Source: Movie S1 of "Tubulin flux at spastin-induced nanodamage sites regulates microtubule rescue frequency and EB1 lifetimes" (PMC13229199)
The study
The authors use purified proteins and cultured cells to study spastin, an ATP-driven enzyme that pulls tubulin out of microtubules and can sever them, and whether free tubulin refills the damaged sites.

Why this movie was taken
It tests the nucleotide state of the free tubulin; a companion movie uses GTP-tubulin. No cells are present. GDP-microtubule extensions were grown from GMPCPP seeds and capped with GMPCPP-tubulin to suppress end dynamics. Fluorescent 12 µM GDP-tubulin was perfused first, then GDP-tubulin with 10 nM spastin. Imaging is by TIRF microscopy. Left: GDP microtubule extensions (grey). Middle: soluble GDP-tubulin (grey). Right: merge, microtubules magenta and soluble tubulin cyan. Any yellow arrows were added by the authors. Scale bar 10 µm. The clock reads 60.0 s in the last frame; none is visible in the first, so when the clock starts and the frame interval are unsure.

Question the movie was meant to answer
Does GDP-tubulin from solution incorporate into microtubules exposed to spastin, and if so, where and how much?

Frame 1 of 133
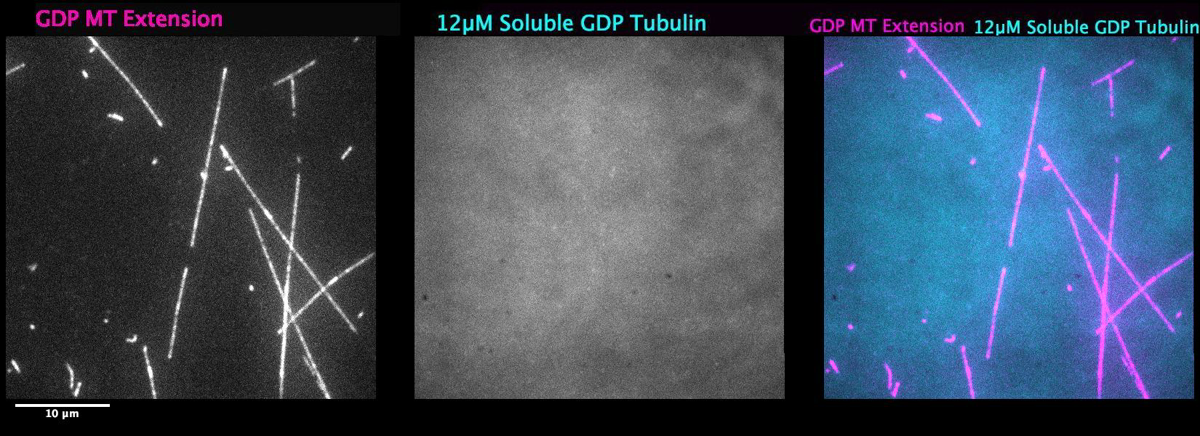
These microtubules are stripped-down versions of the cell's own: a stable GMPCPP seed, a long shaft of GDP-tubulin, and a GMPCPP cap. GTP-tubulin normally adds at a microtubule end and hydrolyses its GTP after joining. The resulting GDP lattice is strained and held in place largely by its neighbours and its stabilised ends. Here the caps protect the shafts from depolymerising, so damage along the shaft can be studied on its own.

Spastin, an AAA ATPase that works as a hexamer, is known to grip tubulin's C-terminal tails and pull dimers out. If enough are lost before they are replaced, the shaft breaks. The experiment asks whether GDP-tubulin can refill those gaps. Free tubulin is thought to be curved with either nucleotide (PMC5945277), but GDP-tubulin polymerises poorly.

At this moment the shafts are mostly long, straight and continuous, with short brighter stretches that are probably seeds. One aligned pair is separated by a gap, which could be an earlier break or simply two microtubules. Soluble GDP-tubulin is almost entirely a diffuse haze. The one exception is a faint, short stretch in the middle of the long upper aligned shaft, close to the noise, and the haze at 12 µM could hide more. The intact lattice suggests that spastin has not yet acted appreciably, and this is probably meant as the tubulin-only stage.

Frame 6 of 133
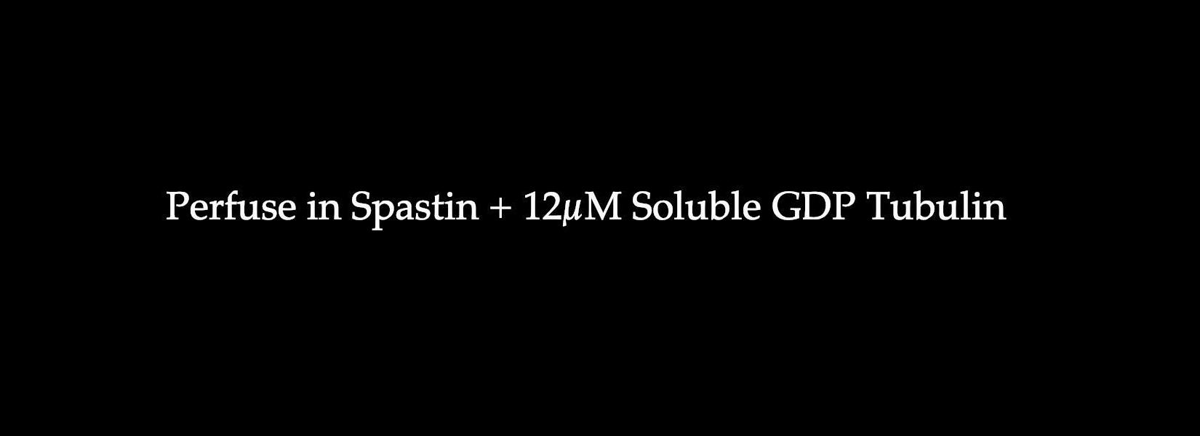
The opening says nothing about how the microtubules behave in free GDP-tubulin alone, because the images before this title card are one exposure held still. Shafts that keep their length, and a gap that neither widens nor closes, are therefore not evidence that the caps held or that the lattice exchanged no dimers with the pool. That exposure does show a starting state: long shafts with the aligned pair already separated, and almost no free tubulin on the lattice.

The card announces perfusion of spastin with GDP-tubulin. The next stage adds the enzyme while keeping tubulin at 12 µM, so new breaks or incorporation are most likely spastin's work, although flow during the exchange could also shift or break filaments and no moving tubulin-only record is available for comparison. Spastin should need some time to bind tubulin tails, assemble into hexamers and remove enough dimers to leave a visible defect. The card itself shows no microtubules, so their response is still unknown.

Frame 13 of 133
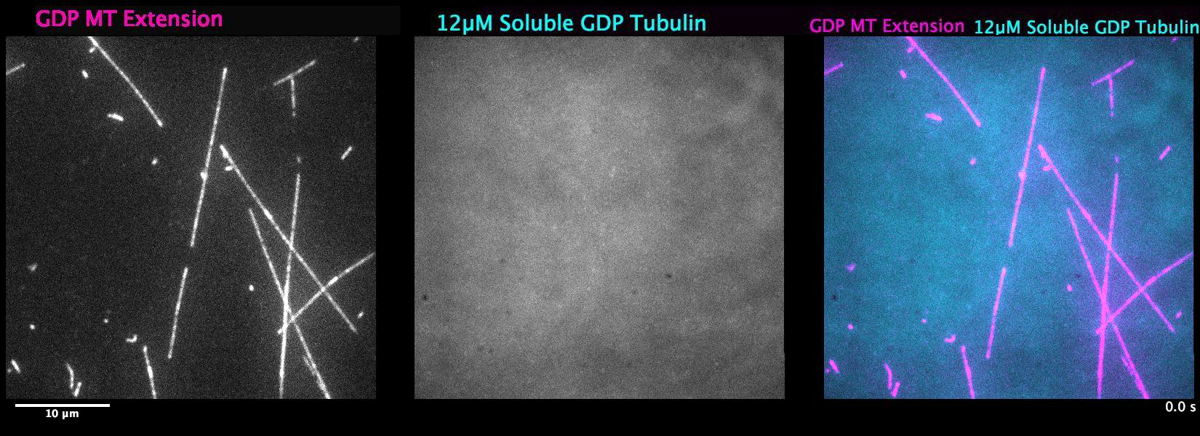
The microtubules enter the spastin stage with their lattice largely intact. At 0.0 s the long shafts are straight and mostly continuous, and the aligned pair is separated by a gap. This is the same exposure as the opening still, so the movie holds no separate before-and-after pair: it cannot show that the shafts came through the solution exchange unharmed, nor that the gap predates the enzyme.

Spastin may already be landing on tubulin tails, but it is unlabelled here, and losing a few dimers would not visibly dim a shaft. The clock probably starts at or just after perfusion, so the enzyme's exact exposure time is uncertain. A small dim piece lies just beyond the end of one long shaft, but this image alone cannot show whether spastin separated it.

Soluble GDP-tubulin is a diffuse, uneven haze that traces neither most shafts nor their ends. The faint short stretch on the middle of the long upper aligned shaft is the only hint of lattice-associated tubulin, and its age relative to spastin is unknown. This is the only baseline for later damage or repair.

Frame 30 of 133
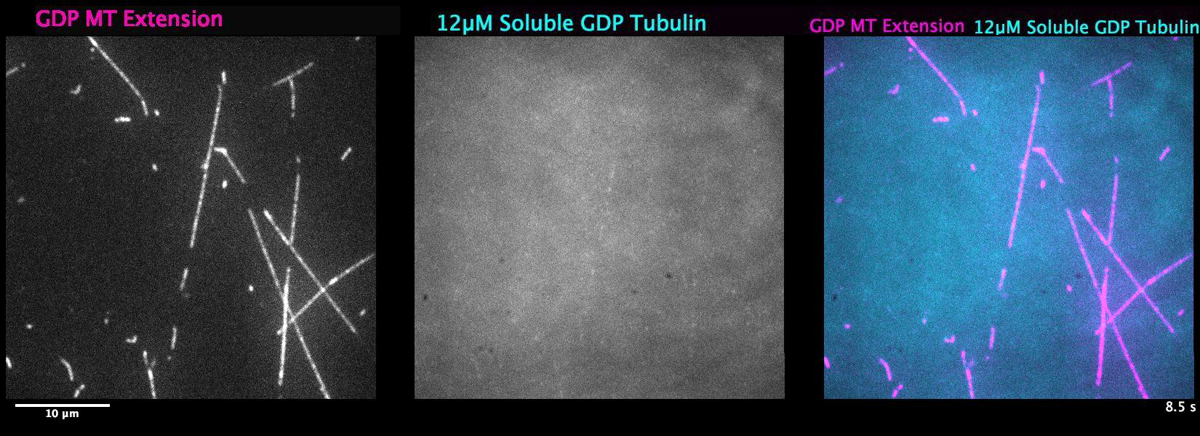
Spastin is now cutting the shafts, while free GDP-tubulin gains only a trace on the lattice. By 1.5 s the lower of the aligned pair has broken mid-shaft and the near-vertical microtubule has split; by 4.0 s the long diagonal one has opened beside a bright, probably GMPCPP, seed. These new breaks within continuous shafts fit internal severing better than loss from the capped ends.

Each cut exposes uncapped GDP-tubulin, which should lose dimers readily. On the diagonal, the seed-side end halts at the seed while the opposite end recedes by nearly 2 µm between 4 and 8.5 s, roughly 0.4 µm/s, consistent with depolymerisation that a stable seed resists. The cut in the lower aligned microtubule likewise widens to more than 1 µm by 4 s, before its fragments bend near their ends at about 7 s and shorten further, probably through weakened lattice, further cutting or subunit loss.

Severing within 1.5 s suggests that spastin was already engaged at clock zero, sooner than I expected. Soluble GDP-tubulin stays mostly as haze, but the faint stretch on the upper aligned shaft persists in place, and averaged over several images weak foci begin to mark the near-vertical shaft and others. This is slight lattice association, far too little to close the cuts.

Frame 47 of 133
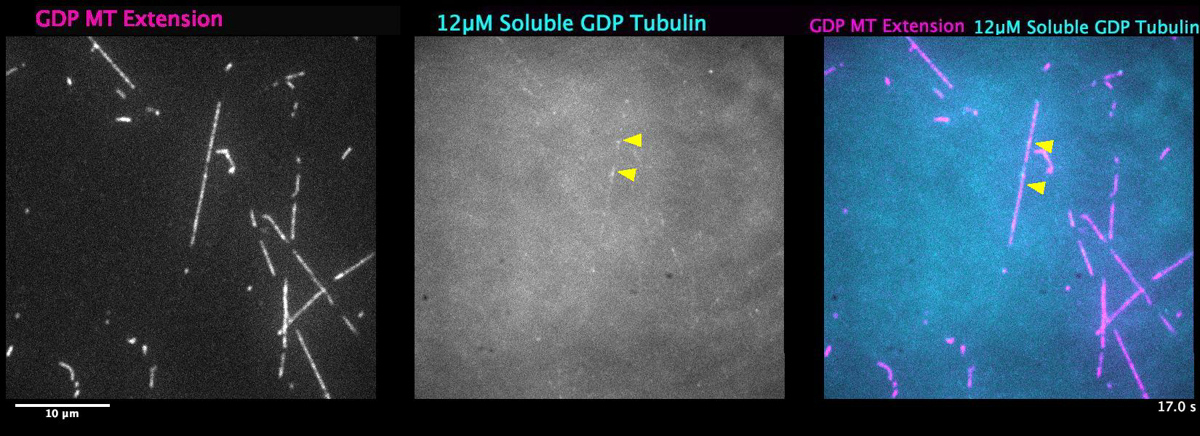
Spastin is now breaking most of the GDP shafts, and soluble GDP-tubulin is entering or sticking to the lattice weakly but widely. In the crossing group, both long diagonals were cut between about 11.5 and 13 s, the shaft crossing them parted beside its seed, and new gaps opened in the near-vertical shaft and bundle by 17 s. Several shafts bent where they broke, consistent with dimer loss making the wall flexible before it parts. The remnants of the lower aligned microtubule shrank or disappeared, probably through subunit loss from uncapped GDP ends or release from the surface. Visible lattice in the field fell by about a quarter over this interval, from roughly 123 to 92 µm.

The long upper aligned shaft lost some length at its top but stayed continuous below. One GDP-tubulin focus on it is arrowed from 14.5 s and a second from 16 s, where the faint stretch seen earlier has brightened, probably at gaps left by spastin. Averaged along all shafts, the free-tubulin signal roughly doubled. The signal does not distinguish insertion from surface binding, and most cuts gained no clear focus, so any refilling is losing to removal.

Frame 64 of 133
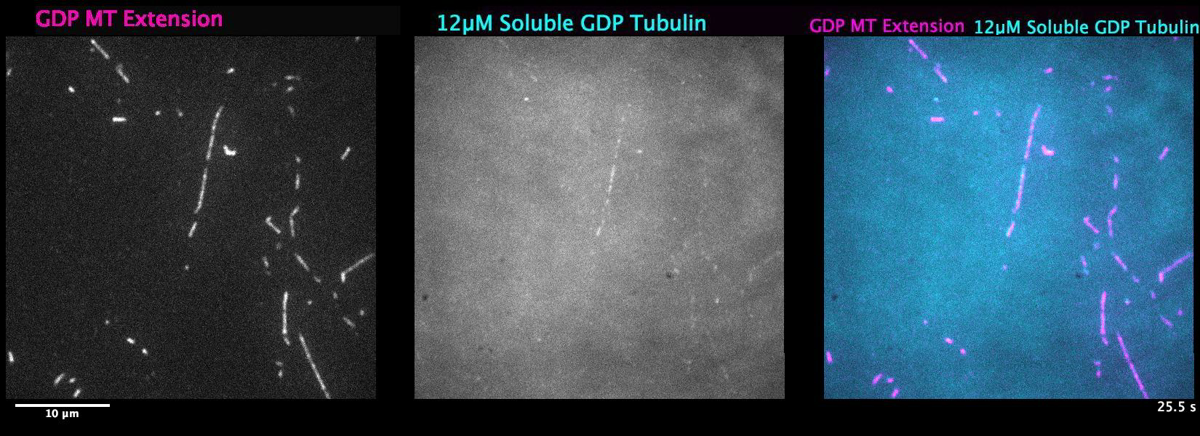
Spastin keeps dismantling the GDP lattice, but one microtubule is now collecting free GDP-tubulin along much of its length. On the long upper aligned shaft, the few foci become an interrupted row by 22.5 s and a clearer one by 25.5 s, with about twice the free-tubulin signal per length of the other remnants, which also gain slowly. At clock zero this shaft carried only its faint middle stretch, so spastin has probably opened many small gaps that GDP-tubulin enters, although tubulin held on its surface remains possible.

That gain does not prevent failure: the shaft's lower end kinks, then separates by 24 s. Elsewhere, the diagonal crossing the bundle curls at its free end by 20.5 s, parts just below that end at 22 s, and the stretch between there and the bundle is gone half a second later. More than 1 µm lost that quickly is faster than the cut ends seen receding so far, so further cutting or collapse onto the bundle probably added to depolymerisation. Short bright remnants persist, probably GMPCPP-rich, including that diagonal's tip. The lower diagonal survives with little clear tubulin signal, so survival need not reflect refilling; shafts may simply differ in spastin exposure or starting damage.

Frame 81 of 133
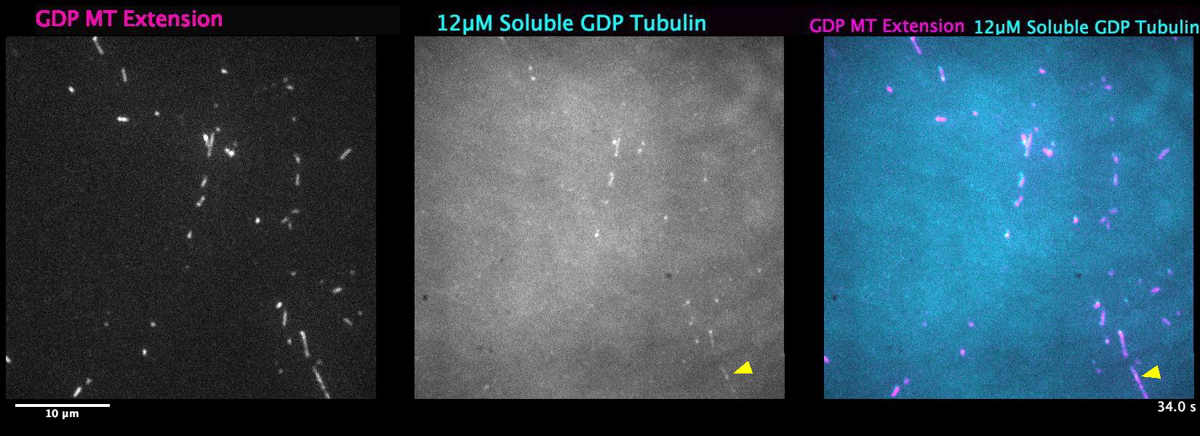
Spastin has now broken the shaft that took up the most free tubulin, so GDP-tubulin's arrival does not keep the lattice intact. The long upper aligned shaft bends at its weak points by 28.5 s, parts into separate pieces by 30 s, and is reduced to short remnants by 34 s. Its tubulin foci stay with surviving pieces as these bend and separate, most clearly in the middle one. That favours firm attachment, probably incorporation, though tight surface binding would look similar. The bright piece beside it at 27 s seems to have drifted in and stuck, rather than being cut there.

Elsewhere, the shaft attached to a bright, probably GMPCPP, seed opens beside it by 28.5 s, and its outer part disappears at about 29 s, within roughly half a second, probably more by release or further cutting than by depolymerisation from the cut. The lower diagonal's survival was only a delay: it kinks by about 29 s and has a gap by 31.5 s, with a tubulin streak on its lower half, arrowed from 33 s. At the same time a small fragment from the breaking bundle settles against its upper tip, and a bright free-tubulin focus appears there at 33 s. Refilling remains patchy and removal is winning.

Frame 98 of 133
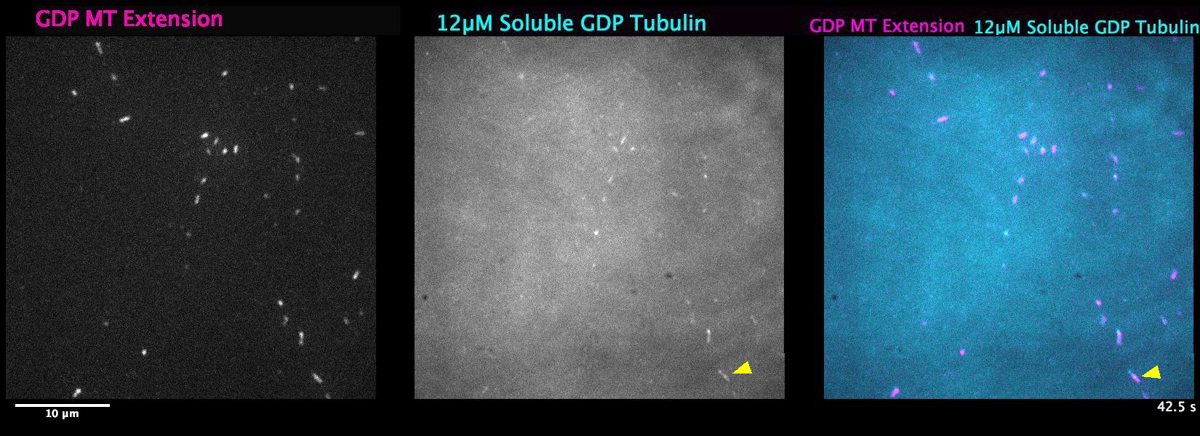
Spastin has now reduced the last long shaft to stubs, and the GDP-tubulin that joined it did not stop this. The upper piece of the lower diagonal bends near its cut end by 37 s, folds into a hook by 38 s and is a short stub by 41 s. Bending before loss again fits a wall thinned by extraction, with uncapped GDP lattice then falling away or being cut further. The bent remnant of the near-vertical shaft is three dim spots by 36 s, and the V formed where a stray piece stuck to the upper aligned shaft comes apart into separate short pieces by about 41 s.

Free tubulin persists as a bright focus at the upper end of that stub and as the arrowed streak on the lower piece, which shortens and then turns by 42.5 s. The streak turns with it, strengthening the case for firm attachment, though not proving insertion into the wall. Some surviving pieces carry little tubulin signal, so endurance probably owes more to GMPCPP-rich lattice than to refilling.

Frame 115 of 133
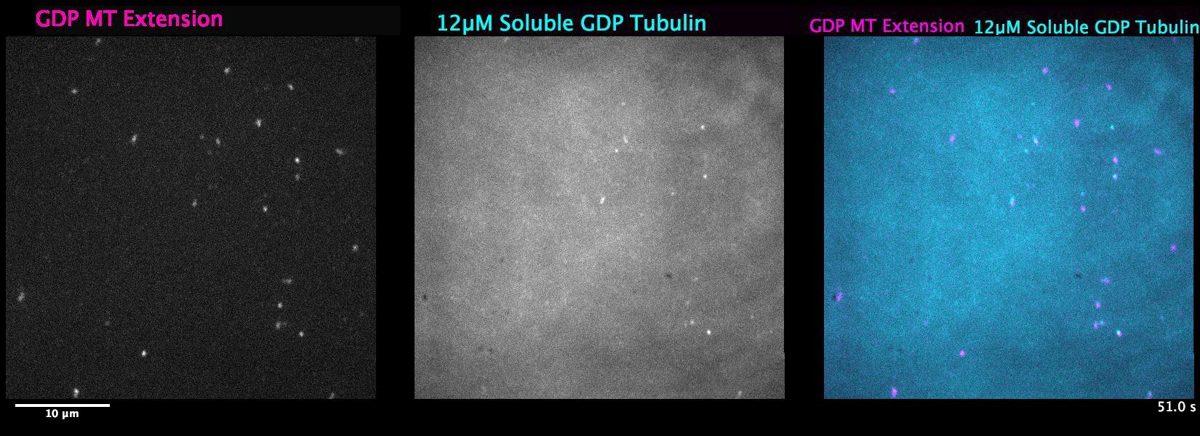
Spastin has left almost no shaft to refill, and pieces that gained free tubulin are still being lost. The arrowed remnant turns sideways by 45.5 s, is a short piece at 47 s and has gone by 48 s, its tubulin streak no longer clear after the turn. Further extraction, depolymerisation or release from the surface could each explain this. The focus low on the former upper aligned shaft also disappears by about 48 s, together with its lattice signal. The stub above the arrowed piece shrinks to a compact spot by 47 s but keeps its focus to 51 s.

One remnant of the upper aligned shaft now shows more free-tubulin signal than original lattice signal. GDP-tubulin there probably outlasted, or partly replaced, the original dimers; bleaching is a weak explanation, because an isolated lattice-labelled piece that stays put has hardly dimmed. Several isolated, probably GMPCPP-rich spots persist with little tubulin signal. Pieces near the old bundle scatter and others appear in new places, so weak tethering and drift now account for some of the changes.

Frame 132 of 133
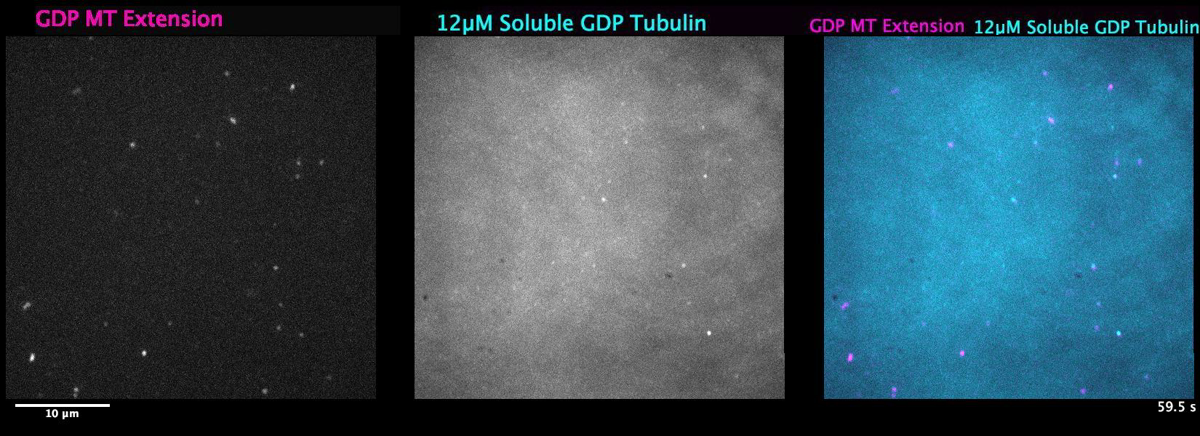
Spastin has run out of long lattice to cut, so this last interval is mostly the slow loss and drift of leftovers. No shaft regrows and no fragments rejoin, although free GDP-tubulin is still abundant. Without GTP, its contacts in the lattice are probably too weak to extend exposed ends.

A few compact GDP-tubulin foci remain in place to 59.5 s, even as the original lattice signal beneath some of them weakens. On the spot left from the lower diagonal, the lattice signal falls by about half while the free-tubulin signal holds; the focus on the old upper aligned shaft does much the same. An isolated lattice-labelled piece elsewhere stays nearly as bright, so bleaching cannot account for this. It fits original dimers being removed while later-arriving tubulin stays, though tight surface binding could also contribute. Other fragments arrive or leave abruptly. One carrying both signals settles by 53 s and stays, so spot counts no longer measure severing.

Overall, GDP-tubulin probably enters spastin-damaged lattice in patches, most strongly on a few shafts, without preventing destruction. Whether GTP-tubulin does better needs the companion movie.

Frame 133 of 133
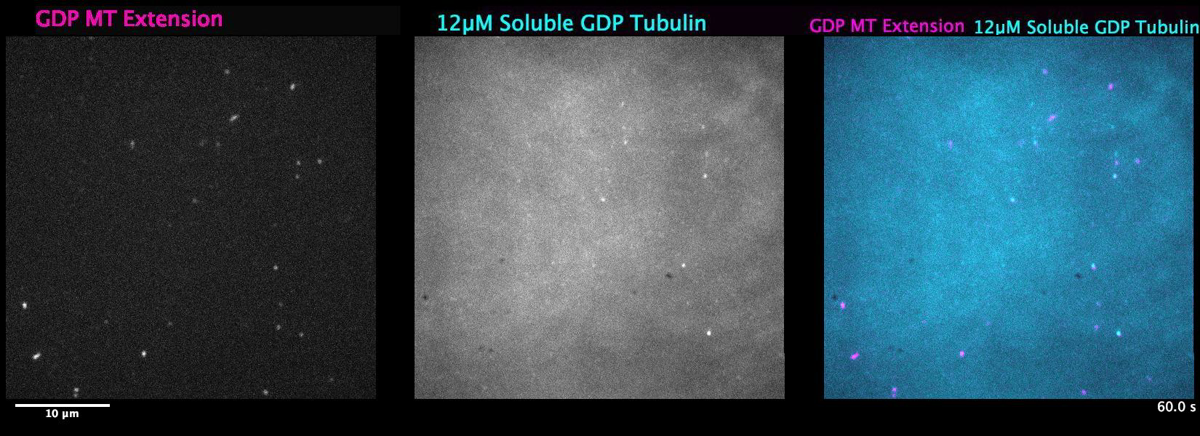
The system did not visibly change in this last half second. The compact GDP-tubulin foci stay where they were, no shaft regrows, and no fragment shows a clear new cut. A few short pieces near the lower left edge shift or turn slightly, as expected of remnants held at only one or two points. The original lattice signal sits slightly to the same side of several foci, so that offset is probably channel misalignment rather than new tubulin added at one end.

By 60.0 s, spastin has turned nearly every long GDP shaft into scattered remnants. Free GDP-tubulin remains on only some of them, while several probably GMPCPP-rich pieces persist with little of it. This supports sparse, patchy incorporation that is too little or too weakly bonded to offset extraction. The movie cannot rule out tight surface binding, or show how much incorporation its haze conceals.

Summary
These microtubules have a GDP shaft that is unstable unless its ends are protected. The tubulin-only opening is a single held exposure, identical to the 0.0 s image, so it gives a starting state but no test of stability or exchange before spastin. With spastin present, shafts opened internally from 1.5 s, as expected if the enzyme pulls dimers from the wall until it parts. Each cut exposes uncapped GDP lattice, and one cut end receded at about 0.4 µm/s. Several fragments bent, shortened or vanished, through depolymerisation, further cutting or release from the surface. Visible lattice fell from about 130 µm to 92 µm by 17 s, 56 µm by 25 s and 10 µm by about 50 s.

Free GDP-tubulin was at most a faint stretch on the long upper aligned shaft at clock zero. It rose gradually there and more weakly on other shafts, giving arrowed foci from 14.5 s and an interrupted row by 25.5 s. That shaft still broke apart by 30 s and was short remnants by 34 s. The lower diagonal lasted longer but was stubs by about 41 s. By 51 s almost no shaft was left. To 60 s, small foci and probably GMPCPP-rich pieces persisted, with no regrowth. Removal outpaced any refilling.

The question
Partly answered. GDP-tubulin probably does incorporate, weakly across many spastin-damaged shafts and in brighter patches on a few, mostly the upper aligned one. Frame 1 shows only a faint short stretch, still slight at frame 30 (8.5 s). Frame 64 (25.5 s) shows the clearest row, with about twice the signal per length of the other remnants. Frames 115 and 133 show a few lasting foci after the shafts have gone. Averaged over surviving lattice, free tubulin rose from about 2% to 14% above the haze by 41 s. In the companion movies it rose only to about 5% with 7 µM GDP-tubulin, but to about 50% by 60 s with 12 µM GTP-tubulin, where long pieces survived; display settings may differ, so only the ranking is safe. Foci that moved with bending pieces favour firm attachment. Insertion is not proven, because tight surface binding could look similar and the haze could hide small amounts. Without a spastin-only condition or a moving tubulin-only record, the movie cannot show whether GDP-tubulin slowed destruction.

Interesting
1. One shaft gathered about twice as much GDP-tubulin per length as its neighbours, starting from a faint stretch already present at clock zero. It may have had more lattice defects, or simply survived long enough to accumulate foci. The difference is clear, its cause uncertain. Labelled spastin, deliberately pre-damaged shafts and foci counted per micrometre of surviving shaft over time would help.

2. Some GDP-tubulin foci outlasted the original lattice signal beneath them. On the last piece of the lower diagonal the lattice signal halved between 51 and 60 s while the free-tubulin signal held. They could be replaced lattice, GMPCPP-bound patches, aggregates or tubulin converted to GTP by trace kinase activity. An isolated lattice-labelled piece lost only about a tenth of its signal in 60 s, so bleaching is a poor explanation and I am fairly confident this is real. Test with a separate seed and cap label, free-tubulin washout, nucleotide analysis and cryo-electron tomography.

3. Several shafts bent before breaking or shrinking, suggesting that extraction softens the wall first. Laser-damaged microtubules that bend sharply also usually break in tubulin alone (PMC7280784). I am fairly confident of the bending, less of its cause, since flow or lost tethers could contribute. Measure curvature and lattice intensity before breaks, with ATPase-dead spastin and flow controls.

